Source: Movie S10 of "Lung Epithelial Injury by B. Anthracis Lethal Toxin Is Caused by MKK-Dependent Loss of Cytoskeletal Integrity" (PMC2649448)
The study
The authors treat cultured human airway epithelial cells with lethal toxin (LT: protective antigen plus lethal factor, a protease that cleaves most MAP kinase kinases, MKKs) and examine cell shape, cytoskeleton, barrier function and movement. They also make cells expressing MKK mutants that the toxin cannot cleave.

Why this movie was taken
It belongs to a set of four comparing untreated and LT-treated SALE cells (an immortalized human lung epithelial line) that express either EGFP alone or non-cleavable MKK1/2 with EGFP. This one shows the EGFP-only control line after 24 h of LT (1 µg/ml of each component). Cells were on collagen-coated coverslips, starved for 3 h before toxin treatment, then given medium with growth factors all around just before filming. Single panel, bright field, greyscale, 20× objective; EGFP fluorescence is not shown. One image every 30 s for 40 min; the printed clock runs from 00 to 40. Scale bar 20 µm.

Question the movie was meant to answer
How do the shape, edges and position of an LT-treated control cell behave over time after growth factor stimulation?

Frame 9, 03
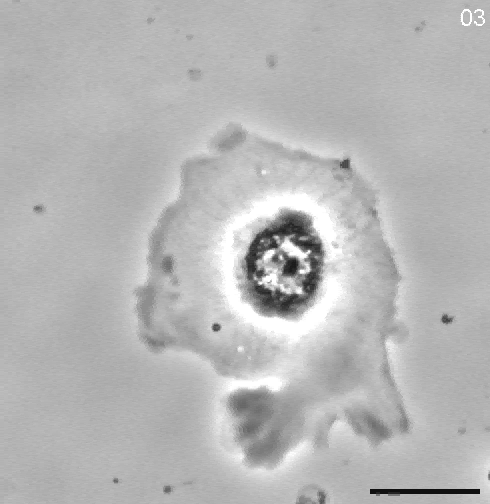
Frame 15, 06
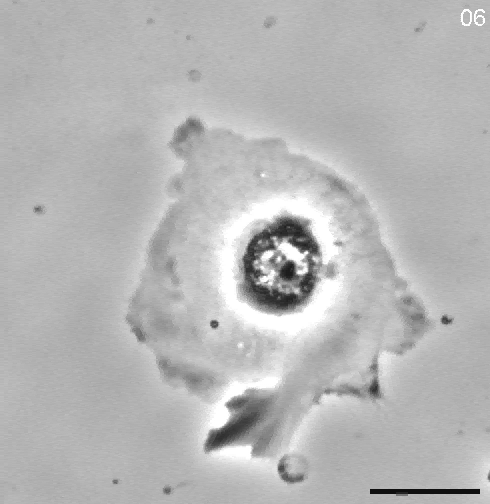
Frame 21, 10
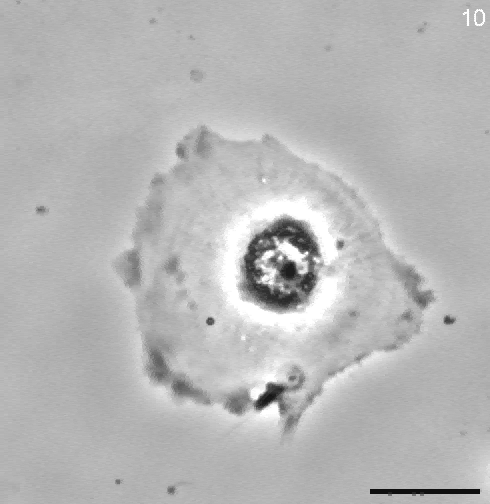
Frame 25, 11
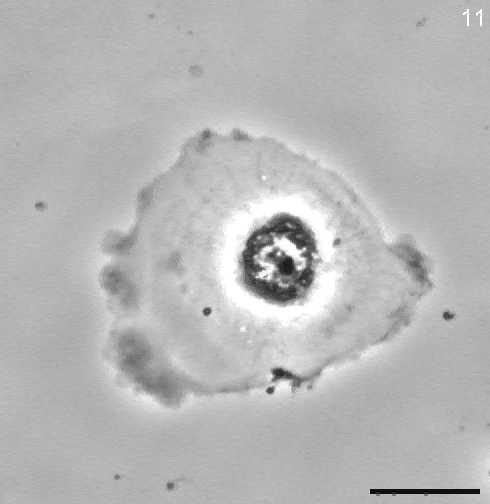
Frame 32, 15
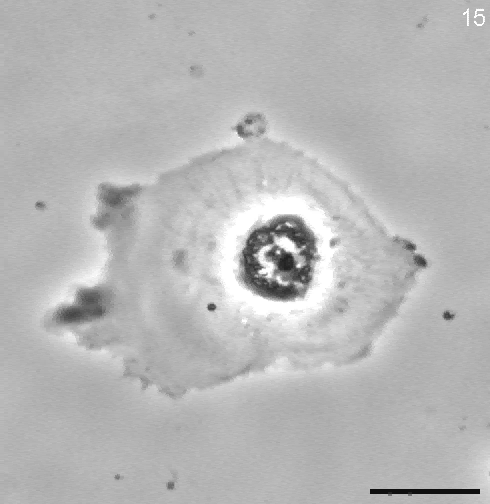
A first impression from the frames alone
Ruffles first travel in opposing senses and adopt one common sense only after meeting on the active flank. Seen: from about frame 9 to 21, lobes on the far margin appear one after another anticlockwise, heading down toward the active flank. The flank lobe on the other side of the cell also drifts anticlockwise by about 25-30 degrees around the nucleus (frames 9-28). Meanwhile the ruffling beside the collapsed extension moves clockwise. The two sets come close on the active flank around frames 21-28. After that the lobe there reverses and runs clockwise as the second ruffle, ahead of the main one. The notes describe one persistent sense and do not mention this opposed phase or the reversal. Inference: the circulation is probably not built-in chirality. It looks more like excitable waves that collide, one winning and setting the direction. Meeting without simple mutual extinction would be unusual for a classical excitable wave. Discrete lobes could also be arising independently and only look like waves.

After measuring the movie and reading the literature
Opposing edge ruffles meet and fuse, once
In one toxin-treated lung cell, ruffles first crawl around the edge in both directions; in the single meeting seen, two fuse and the merged ruffle moves clockwise, while a second clockwise ruffle had already split off just before contact.

What is missing comes first. Untreated S9 and inhibitor-treated S5 could not be traced and rescued S12 was not traced, so nothing here shows that the behaviour depends on LT. No signalling reporter was filmed, so mechanism is untested. Only one meeting was followed in this movie.

The reader claimed that ruffles around this cell first travel in opposite senses, meet, and then share one sense, with one lobe reversing.

The opposed phase is real in this one cell. A kymograph of the jitter-corrected margin shows anticlockwise ridges on the far margin (frames 8-21, -9.8 deg/min), right flank (frames 8-27, -4.6) and lower left (frames 5-13, -5.7), while the dark ruffle by the collapsed extension runs clockwise from about frame 17 (+5.3). On the left and top the direction index goes from -0.51 to +0.66. These windows were chosen after seeing the data, and the permutation test cannot separate waves from lobes arising in sequence.

The meeting is seen; the reversal is not. At frames 23-24 the anticlockwise lobe splits. Its lower part touches the clockwise ruffle at frame 26 and fuses; the upper part, present from frame 24, becomes the second clockwise ruffle. So in the single case available the second ruffle precedes contact, and the dominant ruffle was already clockwise. Collision probably did not set the direction. The final approach is weakly measured: darkness drifts only -2.4 deg/min, and the velocity ridge changes sign without a guided window.

The margin as a whole does not adopt one sense at the meeting. The right flank stays weakly anticlockwise in frames 28-48 (darkness -0.23, p 0.010) until its lobe fades. Later the two large ruffles run clockwise over the top.

Both senses occur in 3 of 3 traced LT-treated cells (S10, S2, S4), against a fixed built-in handedness. S2 has one suggestive fusion, with a faint clockwise arm.

The best reading, an inference, is two-way lateral protrusion waves that split and merge, perhaps helped by geometry near the collapsing extension. The source paper mentions only mobile, randomly oriented protrusions and prints stills. The behaviour is of a known kind: the V-state of splitting, two-way bulges (described in PMC3914813), and colliding dorsal ruffles, of which 79% annihilate and 21% leave a survivor (PMC4289068). What is left is one new example in a new setting.

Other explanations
1. Independent lobes that only look like waves (0.25). For: on the far margin, frames 17-21, discrete lobes appear one after another; the permutation test cannot exclude this. Against: the right lobe and both late ruffles can be followed as continuous bodies.

2. True reversal of one lobe on collision, the reader's version (0.1). For: the second ruffle comes from where the anticlockwise lobe was. Against: the split at frames 23-24 precedes contact, and the lower piece goes on into the main ruffle.

3. Geometry: protrusion drawn toward the collapsing extension (0.3 as a contributor, untested). For: far-margin and lower-left ridges head toward it while it retracts. Against: the right flank lobe moves away from it (121 to 78).

4. Built-in chirality with one fixed sense (<0.05). Against: both senses in 3 of 3 traced LT cells.

5. Artefact: drift, cell rotation, debris or splices (<0.05). Drift was corrected; global rotation cannot give both senses; crossing debris in frames 18-31 is away from the left-margin meeting; round debris at 60-130 deg comes only after frame 41.

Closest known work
Nearest opened: PMC4289068 (read by keyword), circular dorsal ruffles on fibroblasts. Same: circular kymographs, waves splitting into two opposite lateral pulses, head-on collisions with 79% annihilation and 21% one survivor, fusion of colliding ruffles. Differs: dorsal ruffles on fibroblasts, not marginal ruffles on an LT-treated epithelial cell.

PMC3914813 (read by keyword): describes lateral waves around spreading cells (Doebereiner 2006) and the Machacek & Danuser V-state, bulges that split and travel along the edge in different directions. Those two primary papers were not opened.

PMC6432713 (read by keyword): Ras/PIP3 excitable waves; passages returned give no collision data.

PMC2649448 (source, opened): names mobile protrusions only.

PMC8355319 (not opened, abstract): adjacent ruffles collide to form macropinosomes.

Left as new: only the setting (LT-treated airway cells) and one example of fusion with a daughter ruffle splitting off just before contact.

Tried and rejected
The first edge mask failed in some frames (false bands at 33-37 and 43) and was replaced by a dynamic-programming trace. That trace still misreads the collapsed extension (180-210 deg, frames 15-21, not used) and cuts off dark ruffles after about frame 30. Edge tracing of S5 and S9 locked on to the nucleus or cell body, so both were dropped. S4 is mis-traced at about 150-260 deg, and in places later; its traces were checked by overlay at four frames only. S2 has false horizontal bands (for example near frames 14, 17 and 85). The frames 21-25 velocity ridge was dropped as ambiguous. The reader's reversal and its collision-sets-direction inference were not kept.

